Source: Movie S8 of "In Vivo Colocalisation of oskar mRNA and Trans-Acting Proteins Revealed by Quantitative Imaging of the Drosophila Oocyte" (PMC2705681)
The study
The authors inject molecular beacons, probes that fluoresce on binding their target RNA, into living Drosophila egg chambers (stages 7 to 10). They follow native oskar mRNA from the nurse cells, where it is made, to the oocyte, and ask how proteins such as Staufen take part in its transport.

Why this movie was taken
It looks closely at the ring canal, the opening joining a nurse cell to the oocyte. The flies carry Staufen-GFP in place of the natural Staufen. Green is Staufen-GFP; red is oskar mRNA-protein particles (oskar mRNP) lit by the beacons. Single merged view; labels put the nurse cell on the left and the oocyte on the right, with a dashed line between them and coloured arrowheads for Staufen and oskar mRNP. A title card opens the file. Each image is a spinning-disk confocal projection of 12 planes 1.2 µm apart; the caption gives 30 min in total. No clock or scale bar is visible in the frames checked.

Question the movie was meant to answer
How do oskar mRNA particles and Staufen particles behave, separately and relative to each other, around the ring canal?

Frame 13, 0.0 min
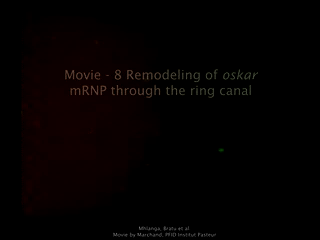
A Drosophila egg chamber joins fifteen nurse cells to one oocyte through ring canals, actin-lined openings left by incomplete cell divisions. Nurse-cell nuclei transcribe oskar, and the mRNA is packaged with proteins into mRNPs that pass through these canals into the oocyte. Other work shows that dynein, with Egalitarian and BicD, drives this first leg along microtubules, while kinesin-1 later carries oskar to the posterior pole, where Oskar protein founds the germ plasm. Staufen, a double-stranded-RNA-binding protein, is needed for that second leg. The open question is where Staufen and oskar meet: if they travel together from the nurse cell, particles should carry both signals before the canal; if the mRNP is remodelled on passage, as the title proposes, the pairing should change there.

Here the title card is still dissolving into the first image, so the cells are only faintly visible. The nurse cell already holds a diffuse haze of oskar beacon signal with a few weak specks, probably mRNPs, though unbound beacon and background could contribute. The oocyte side is nearly dark apart from one compact Staufen-GFP focus without evident oskar signal. At this dimness, neither the canal, particle movement nor absence of co-localization can be judged.

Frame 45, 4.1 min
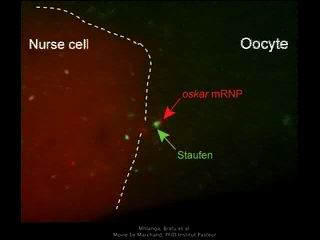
The nurse cell and oocyte now show Staufen and oskar meeting at the ring canal, at first as neighbours rather than one merged particle. Nurse-cell particles look mixed early on, but the brightest are dominated by Staufen once the beacon haze lying over and under them is discounted; only a few dim ones carry comparable oskar signal. They are therefore weak evidence that oskar mRNPs already hold Staufen before the canal, and in fixed egg chambers little oskar overlapped with Staufen-GFP in nurse cells (PMC10202831). A larger oskar cluster then sits at the boundary with little visible Staufen. In the later marked views, a compact Staufen focus appears at the oocyte mouth of the canal with an oskar mRNP against its oocyte-facing side, and then slightly deeper in the oocyte, still beside a now faint oskar signal. If these are the same particles, the pair has moved inward together, perhaps docking or exchanging components, but two marked positions cannot prove it.

The beacon haze stops sharply at the cell border, probably mostly unbound probe concentrated in the nurse cell. The marked views are held stills, so they give no transport speed.

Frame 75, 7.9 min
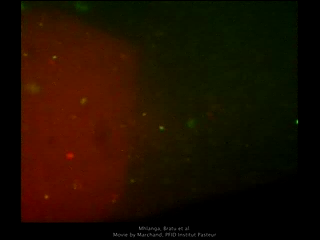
Staufen travels deeper into the oocyte from the canal mouth, with an oskar mRNP beside it for the first part of the way. After the annotated hold, the compact Staufen-GFP focus advances by a small step in almost every new image, and the oskar mRNP keeps its place next to it for about three images before fading. Staufen-GFP then dims across the whole field in single-image jumps, mostly when a very bright particle is present, so this is probably display scaling rather than loss of protein. A faint, broader focus can still be seen continuing the same path, and the diffuse Staufen patch now lying deeper is probably that particle, partly out of focus, well inside the oocyte. So steady a progress suggests slow directed transport or bulk flow from the canal rather than a pause; dynein-driven flow through ring canals is known from stage 9 egg chambers (PMC8896832).

Behind it, small particles carrying both signals appear beyond the canal, the leading one now where the focus had been a few images earlier. Staufen may have joined oskar locally, or mixed particles may have arrived from the nurse cell; autofluorescence and projection overlap remain possible, and no single particle was followed across the canal itself.

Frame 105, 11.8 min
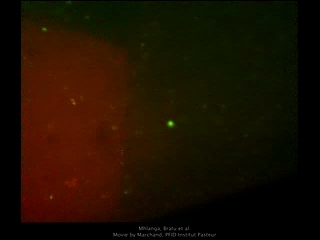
Staufen keeps moving away from the ring canal, and a second encounter with oskar at the canal mouth starts another such journey. The first Staufen particle sharpens, fades and broadens as it shifts in depth, yet continues inward in small steps until it is several canal openings inside the oocyte. One of the small mixed particles behind it also steps inward before the group thins out.

Two compact bodies then touch at the oocyte mouth of the canal, where the authors mark a "collision". Both carry strong Staufen-GFP, including the one marked as oskar mRNP, so this is not simply a Staufen-free mRNP meeting a separate Staufen particle. A streak with mixed signal lies beside them at the border, probably another mRNP passing through the canal. The contact is seen in only one acquired image, which the hold then repeats, so its duration is unknown; motion during the stack could smear the streak, or image one particle twice.

When recording resumes, the doublet and streak are gone, and one bright Staufen focus with little oskar advances inward through three successive images. The bodies may have fused, or one may have left the volume. Onward movement after a brief encounter fits directed transport or flow, though the identity of the focus with either body is a guess.

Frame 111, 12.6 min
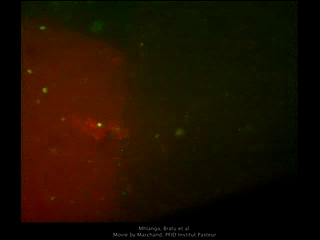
The nurse cell now gathers oskar mRNA on its side of the ring canal while the Staufen-rich particle beyond it fades. That particle, which had been advancing steadily, takes one more small step and then stays nearly still, dimming into a broader, fainter focus. This is a pause rather than a sustained run, and the fading probably reflects a shift in depth. Dimming alone does not show disassembly, especially as Staufen-GFP brightness fluctuates field-wide.

A smaller mixed particle appears between the border and this focus and moves slightly inward, so it probably came through the canal, though no passage was seen.

An irregular oskar-rich cloud then appears within one image step, reaching from the nurse-cell cytoplasm to the border, with a compact Staufen spot in or over it. It may be several mRNPs funnelled together before passage. Whether the Staufen spot belongs to one of them cannot be told, because on so bright an oskar background any Staufen particle would look mixed. Repeated neighbouring spots in the nurse cell probably come from one or a few particles moving during the stack.

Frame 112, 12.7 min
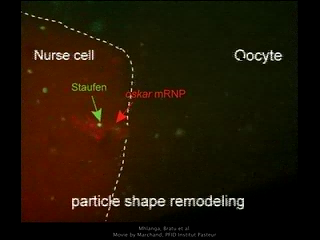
The system itself has not moved: this is the same moment held still, so the weaker signals are an effect of the annotation, not loss of Staufen or oskar. The labels do place the oskar-rich cloud in the nurse-cell cytoplasm with its leading end at the gap in the outline, presumably the ring canal. Staufen is concentrated in one compact spot further back in the cloud, and the marked oskar mRNP material lies between it and the opening.

The authors read this as "particle shape remodeling", meaning one large mRNP loosening or stretching as it approaches the canal. Several mRNPs drawn together by dynein or cytoplasmic flow could look the same, as could motion during the stack. Ring canals at these stages are usually micrometres wide, so squeezing through need not be the cause. A still cannot show the shape changing; later frames must.

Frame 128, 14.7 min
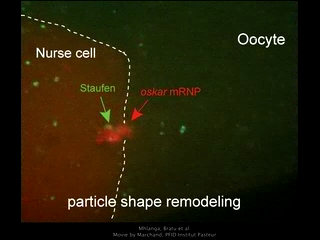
The nurse cell is now feeding the oskar-rich cloud into the ring canal: its front has crossed the cell boundary at the gap and just enters the oocyte. Its rear has advanced further than its front, so the scattered material has gathered into a shorter, denser body. This makes my earlier description of loosening or stretching look wrong, since the visible remodelling is mainly compaction. Dynein pulling several mRNPs toward the same opening could produce this, as could cytoplasmic flow. The higher brightness is less informative, because the annotated hold was dimmed, and the sudden step after it gives no transport speed.

Staufen does not lead the passage. It remains a weaker, blurred spot on the cloud's nurse-cell part, while the front is almost purely oskar, so most of this RNA seems to enter with little detectable Staufen. Deeper in the oocyte, a bright Staufen body with little oskar lies near the faded focus, possibly the same particle back in the imaged depth.

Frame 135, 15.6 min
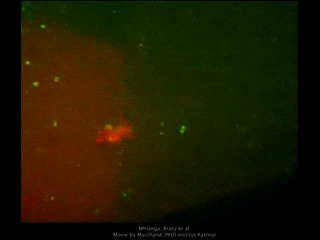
The oskar-rich cloud has not moved. This is the same moment with the annotations removed, so the interval cannot be read as a pause in the ring canal. The hold had muted the signals. Compared with the unannotated view when it first gathered, the cloud is not only shorter but carries at least half as much oskar signal again, while the nurse-cell haze is almost unchanged. More mRNPs have therefore probably joined it or come into the imaged depth, so compaction alone is not the whole change.

Besides the marked Staufen spot at the cloud's edge, a second compact spot with mixed signal lies inside its nurse-cell part, although the front entering the oocyte is still mostly oskar. This fits several mRNPs bunched together with unequal Staufen loads, but overlap in the projection could add to it.

Deeper in the oocyte, the Staufen-rich body is two touching spots, with two fainter mixed particles nearer the canal. They could be paired particles, or single ones imaged twice as they moved during the stack. Many nurse-cell specks also look mixed, but they carry no more oskar signal relative to Staufen than this Staufen-rich body does, so they do not show that pairing precedes passage.

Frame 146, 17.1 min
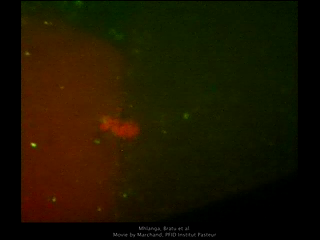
The nurse cell is passing the oskar-rich cloud through the ring canal, and about half now lies in the oocyte. The cloud first draws in its trailing lobe and rounds up, then lengthens as its front moves deeper while its rear hardly follows. Stretching therefore does occur, so my earlier correction was too one-sided. This fits dynein pulling the leading mRNPs through while others lag, though flow or rotation of a loose cluster could look similar.

Staufen stays behind. The mixed spot inside the cloud is lost during rounding, while the one at the rear edge brightens, then blurs and fades on the nurse-cell side. It could be dispersing, detaching or leaving focus, but the oocyte-side front has little detectable Staufen. That supports oskar crossing largely without it here.

Nurse-cell specks change position between frames, far more mobile than the cloud, so its slowness probably reflects its bulk or tethering. Deeper in the oocyte, a Staufen body fades and one reappears, identity uncertain.

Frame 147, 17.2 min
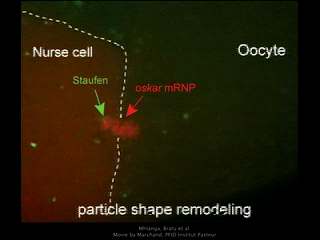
The oskar-rich cloud and its neighbouring particles have not moved: this is the same moment held and annotated, so the muted signals do not show RNA or Staufen being lost.

The outline does support the earlier reading that the cloud straddles the ring canal, with roughly half of it now in the oocyte. Its narrow waist lies slightly on the nurse-cell side, while the broad front lobe spans the opening. That fits several mRNPs joined loosely, with the leaders pulled ahead, better than one body pinched by the canal rim. The gap was drawn by the authors, however, so it cannot measure the canal.

The authors place Staufen at the trailing tip, where a weak mixed signal remains, and oskar mRNP at the front. Staufen therefore probably still touches the rear of the cloud rather than having fully detached, but whether it follows the RNA through the canal needs later frames.

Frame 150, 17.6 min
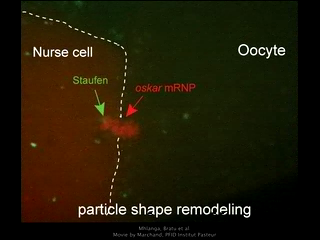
The oskar-rich cloud and Staufen have not moved: this is still the same held moment, with half of the cloud through the ring canal. Even the highly mobile nurse-cell specks stay exactly in place, so the stillness says nothing about stalling or tethering of the RNA in the canal.

The settled view shows the weak Staufen signal as a small wisp on the outer edge of the cloud's trailing tip, while the oocyte-side lobe is almost purely oskar. That fits Staufen being carried by only one or a few mRNPs at the rear, or loosely attached there, but it is not new evidence that the two are bound, since projected planes could overlay them. A separate faint mixed particle lies just behind the cloud in the nurse cell and is not visibly part of it. Whether Staufen follows the RNA or is left behind remains open.

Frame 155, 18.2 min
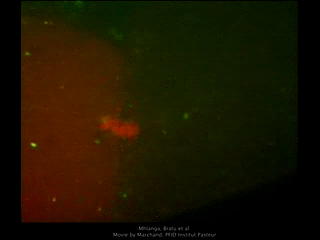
The oskar-rich cloud has not advanced: this is still the same moment, now without the annotations, so the interval reveals neither a stall in the ring canal nor a transport speed. The recovered signal confirms that the lobe in the oocyte is almost purely oskar, with only a weak mixed wisp at the trailing tip.

The clearer view adds one detail that the annotations had obscured. A few faint oskar-rich specks lie beside the cloud near the canal's edge, and a weak Staufen spot sits close by, just on the oocyte side. These could be small mRNPs crossing separately or shed from the cloud, though specks this dim may be noise. My picture of Staufen confined to the rear therefore holds for the cloud itself, but not for its immediate surroundings.

Deeper in the oocyte, the larger body is mostly Staufen. The brightest nurse-cell particle looks mixed against the beacon haze, yet beyond that haze its share of oskar signal is about the same as this body's. The two are thus much alike, and neither is good evidence of an oskar-Staufen pair.

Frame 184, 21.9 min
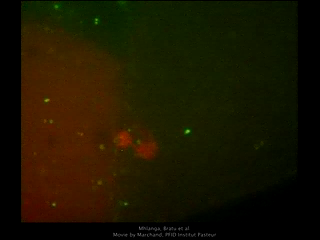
The nurse cell completes delivery of the large oskar-rich cloud. After many images with little advance astride the canal, its front moves deeper, its rear clears the boundary and the whole body enters the oocyte. A second oskar body then follows: a faint patch appears on the nurse-cell side behind a cloud that is still undiminished, then brightens and compacts as it reaches the canal. This is probably a following mRNP cluster rather than a broken-off tail. Once inside, the leading body spreads into a dense part and a diffuse lobe and loses about two fifths of its oskar signal, while the nurse-cell haze hardly changes. It may be shedding mRNPs or shifting partly out of the imaged depth. Release from crowding or tethering, followed by dynein-driven movement, could explain the delayed advance, as could flow.

A bright Staufen particle in the oocyte can be followed through this exit. It appears near the cloud's front, moves away alongside the border, turns back past the front and then steps steadily deeper, without merging. Proximity alone therefore did not cause stable pairing. The trailing Staufen wisp fades near the boundary, and a small Staufen spot later lies between the two oskar bodies, so some may have followed the RNA. Both bodies remain mostly oskar.

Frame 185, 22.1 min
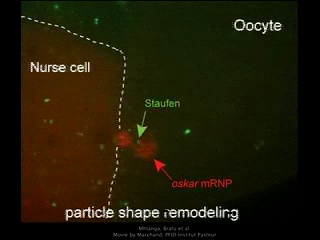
The oskar bodies and Staufen have not moved: this is the same moment held and annotated, so the muted signals do not mean that RNA or Staufen is being lost.

The outline does sharpen the positions. The larger oskar body lies wholly in the oocyte, and the smaller one sits in the gap taken as the ring canal, with most of it already on the oocyte side. My earlier wording that it had only "reached" the canal therefore understated its progress.

The authors mark Staufen as the small, weak spot at the rear edge of the larger body, facing the follower, not the bright particle deeper in the oocyte. If this is the wisp seen earlier at the trailing tip, a little Staufen crossed with the RNA while staying at its rear. That continuity is a guess, because the wisp had faded near the boundary. The spot could also be a separate Staufen particle in the oocyte meeting the mRNP there, or one overlying it in the projection.

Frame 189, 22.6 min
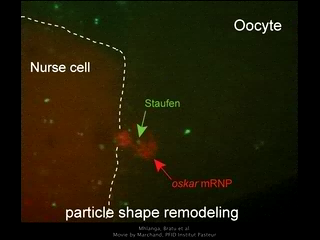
The oskar bodies and Staufen have not moved: this is still the same held moment, and even the mobile nurse-cell specks stay exactly in place, so the stillness does not show the follower stalling in the ring canal.

The settled view shows the larger oskar body as uneven, denser on one side and fading into a diffuse fringe near the marked Staufen spot. That fits a loose group of mRNPs better than one solid particle, though motion during the stack could also blur it. Faint oskar signal seems to reach from this body toward the follower, so the two may be loosely joined, although blur between close bodies would look the same. The follower first appeared behind a leading cloud that had lost nothing, so a separate cluster still fits better than a split.

Staufen sits at the larger body's rear margin, with a second faint spot beside the follower at the canal's oocyte side. Neither overlaps the dense oskar signal, so they look like neighbours rather than fully mixed particles.

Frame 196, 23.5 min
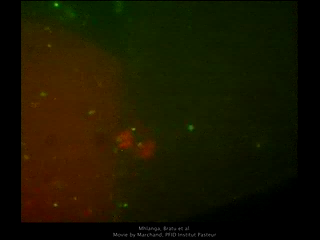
The two oskar bodies stay close to the ring canal as live recording resumes, and the leader thins out. Rearranged nurse-cell specks show that time has passed, but the hold is followed by what is probably a single image step, so the lack of advance says little about whether delivery leads into a long directed run. Tethering, bulk or balanced motors could hold the RNA here, yet so short an interval cannot tell.

The leading body loses its diffuse fringe and about a third of its oskar signal, while the follower slightly gains, so the two are now about equal. The leader may have compacted or shed RNA, and movement in depth could do the same; some may also have passed to the follower, though nothing shows it. Weak oskar signal still lies between the bodies, so a loose join remains possible, as does simple blur.

Two small Staufen-containing spots persist, one at the leader's rear margin and one beside the follower. Both shift only slightly, so they are probably neighbours rather than chance overlays, although their apparent gain in oskar signal could come from removal of the annotation. The deeper Staufen particle dims and takes a last small step inward.

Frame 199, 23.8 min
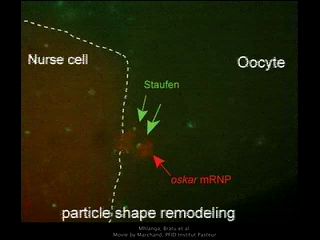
The follower oskar body loosens in the ring canal while the leading body keeps its form, and neither moves deeper into the oocyte. In the one clear live step before the hold, nurse-cell specks rearrange, but the follower stays astride the gap and turns from a compact mass into a fainter, grainier cloud. The leader dims less, so a field-wide brightness drop cannot explain all of this. Loosely joined mRNPs may be spreading or shifting in depth; either fits the authors' "shape remodeling" without showing RNA loss. My note that the follower matched the leader in brightness therefore caught only a transient state.

Staufen keeps its two positions, now apparently both marked by the authors: one spot beside the follower, one against the leader's rear margin. The latter becomes clearer before the annotation mutes everything, while the oskar body beside it stays largely free of Staufen. This strengthens the case for lasting contact, perhaps docking, without visible mixing. The deeper Staufen particle dims and barely moves.

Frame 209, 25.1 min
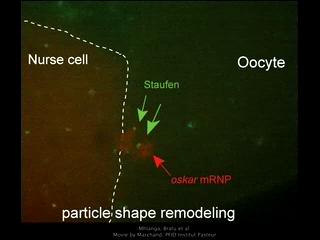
The oskar bodies and Staufen have not moved: this is still the same held moment, with even the mobile nurse-cell specks fixed in place, so it says nothing about stalling or a lasting dock at the ring canal.

The hold does test how far fine detail can be trusted. The texture of both oskar bodies and the apparent oskar share of small Staufen spots drift with image compression while nothing moves, so my "grainier" follower is weak evidence that its mRNPs loosened; its dimming and spread before the hold remain the better sign.

The positions are steadier. Staufen stays pressed against the leading body's rear margin, and the second marked spot lies just off the follower. Weaker Staufen-containing specks also sit along the follower's opposite edge, near the canal rim, so my account of two positions was incomplete. Staufen probably sits on several small neighbours around this mostly Staufen-poor RNA, though projection could place them together.

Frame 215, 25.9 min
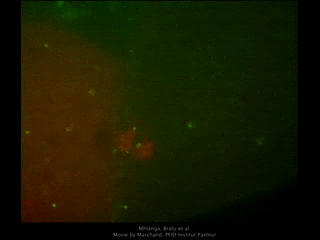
The oskar bodies and Staufen have not moved: this is the same moment with the annotations removed, and the nurse-cell specks keep their exact positions, so it shows neither a stall in the ring canal nor transport.

With signal recovered, the leading body is a fuller, rounder mass with one Staufen-containing spot set into its rear margin. That spot also carries some oskar signal, so a small mixed mRNP lodged against a Staufen-poor one is as likely as a pure Staufen particle docking; overlap in the projection could look the same. The follower stays dimmer and more uneven, with tiny mixed specks along its edge by the canal, which still fits a loose group of mRNPs.

Deeper in the oocyte, the Staufen particle has a faint oskar-like fringe on its canal-facing side, too weak to call a pair. Another Staufen spot, hidden by the label during the hold, lies near the oocyte border well away from the canal and without an oskar body. A spot has lain beside the border here in most images since early in the recording, sliding slowly along it, so it is probably one long-lived particle held at or near the cortex. Staufen particles thus do not gather only where this RNA enters.

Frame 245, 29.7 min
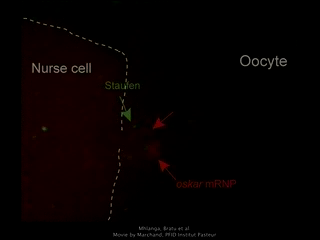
The follower oskar body breaks up and leaves the ring canal. In the first new image after the hold it has come apart into two oskar pieces: a small one against the Staufen spot just inside the oocyte, and a longer one stretched between the canal rim and the leading body. In the next, the small piece has moved inward, where the authors mark it beside the leader, and the longer one has faded to a little oskar-rich material with mixed specks at the rim. So visible a separation supports a loosely held group of mRNPs, though the faded part may have moved in depth rather than dispersed.

Staufen now separates into two behaviours. The leader shifts inward over these two images, and the Staufen-containing spot at its rear margin moves with it at the same spacing, which strengthens the case for attachment. The marked spot once beside the follower stays near the canal: an oskar piece touches it in one image and has moved past it in the next, so my "lasting neighbour" reading there did not mean binding. Staufen thus seems to associate with some mRNPs and not others, without visible merging.

The positions then stay fixed in an annotated hold, and the final dimming is the movie fading out, not loss of RNA or Staufen.

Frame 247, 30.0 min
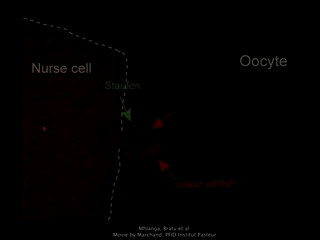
The oskar bodies and Staufen have not moved: the movie is fading out over the same held moment. The loss of the Staufen-containing spot from the leading body's margin is therefore not detachment. The brightest nurse-cell particle shifts from Staufen-rich to mixed without moving, so marker proportions mean little at this dimness.

Taken together, the movie shows large, mostly Staufen-poor oskar bodies changing shape as they cross the ring canal, then staying near it for the few images that remain. Small Staufen-containing particles behave differently: several move steadily deeper into the oocyte, one moves with the leading body, another stays by the canal, and none visibly merges with the RNA. Nurse-cell particles that look mixed do not settle whether Staufen joins oskar earlier, because most carry little more oskar signal than Staufen particles in the oocyte. Entry by dynein or by flow, followed by gradual Staufen loading in the oocyte, would fit; fixed-tissue work also finds that Staufen joins oskar mainly in the oocyte (PMC10202831). Selective exchange or chance encounters in a crowded passage would fit too. Neither motors nor binding was tested here.

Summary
Nurse cells make oskar mRNA, package it into mRNPs and pass these through ring canals to the oocyte. Other work assigns this leg to dynein, and the later posterior leg to kinesin-1 and Staufen. A compact Staufen-GFP focus first appears at the canal's oocyte mouth beside an oskar mRNP, and moves steadily deeper in small steps, outlasting its visible oskar neighbour, until about 9 min. A brief "collision" (10.3 min), seen in a single acquired image, is followed by another Staufen focus that moves inward and then pauses. At about 12.6 min an oskar-rich cloud gathers on the nurse-cell side. It compacts by 14.7 min, elongates across the canal by 17.1 min, and lies wholly in the oocyte by about 22 min, thinning as a second body follows. The follower becomes fainter and more diffuse, then breaks into two pieces just after 25.9 min; one moves inward and the other fades at the rim. The large bodies stay mostly Staufen-poor. The file holds only about 54 different images, roughly half a minute each if they fill the captioned 30 min; annotated holds distort the listed times, so these cannot give transport speeds.

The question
The movie answers partly. It shows clearly that large oskar bodies change shape during passage (12.7, 14.7, 17.1–17.6, 21.9 and after 25.9 min). Staufen particles are smaller and compact, and mostly lie beside the large bodies or at their rear. Three can be followed stepping inward past or away from the oskar signal. One spot shifted inward with the leading body while another stayed near the canal as an oskar piece passed it (after 25.9 min), suggesting selective attachment; neither visibly merged with the RNA. Nurse-cell particles that look mixed mostly carry little more oskar signal than Staufen particles in the oocyte, so this movie does not show pairing before the canal. The same study's whole-chamber movie likewise shows them overlapping mainly near the oocyte posterior, and fixed egg chambers show little overlap in nurse cells (PMC10202831). Projection overlap, image-to-image display scaling and possible autofluorescence leave binding and exchange unresolved, and motors were not tested.

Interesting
1. Small Staufen particles move steadily inward while the large oskar bodies stay near the canal. Dynein-driven flow carries even neutral particles through ring canals at stage 9 (PMC8896832), so the oskar bodies may lag because of tethering, bulk or balanced motors. Confidence in the Staufen movement is moderate to high; in the lingering low to moderate, since only a few images follow entry; in the cause low. Fast tracking after acute dynein or microtubule disruption, with inert beads to report flow, would test this.

2. The bodies look like loose groups of mRNPs: the cloud compacts, gains signal and stretches, the leader thins after entry, and the follower comes apart. Crossing in groups could deliver RNA in bursts. Confidence is moderate, because movement in depth could mimic gain and dispersal. Faster volumetric imaging, photoconversion of tagged oskar, and single-molecule FISH counts could separate loose groups from single large particles.

3. A Staufen particle without an oskar body lies near the oocyte border, away from the canal, in most images from early on to the end, sliding slowly along the border. Such persistence suggests cortical holding; it could carry another RNA or hold unlabelled oskar. Confidence is moderate that it is one long-lived particle and low about its nature. Probes for bicoid and oskar, a cortical marker, and controls without GFP or beacons would help.

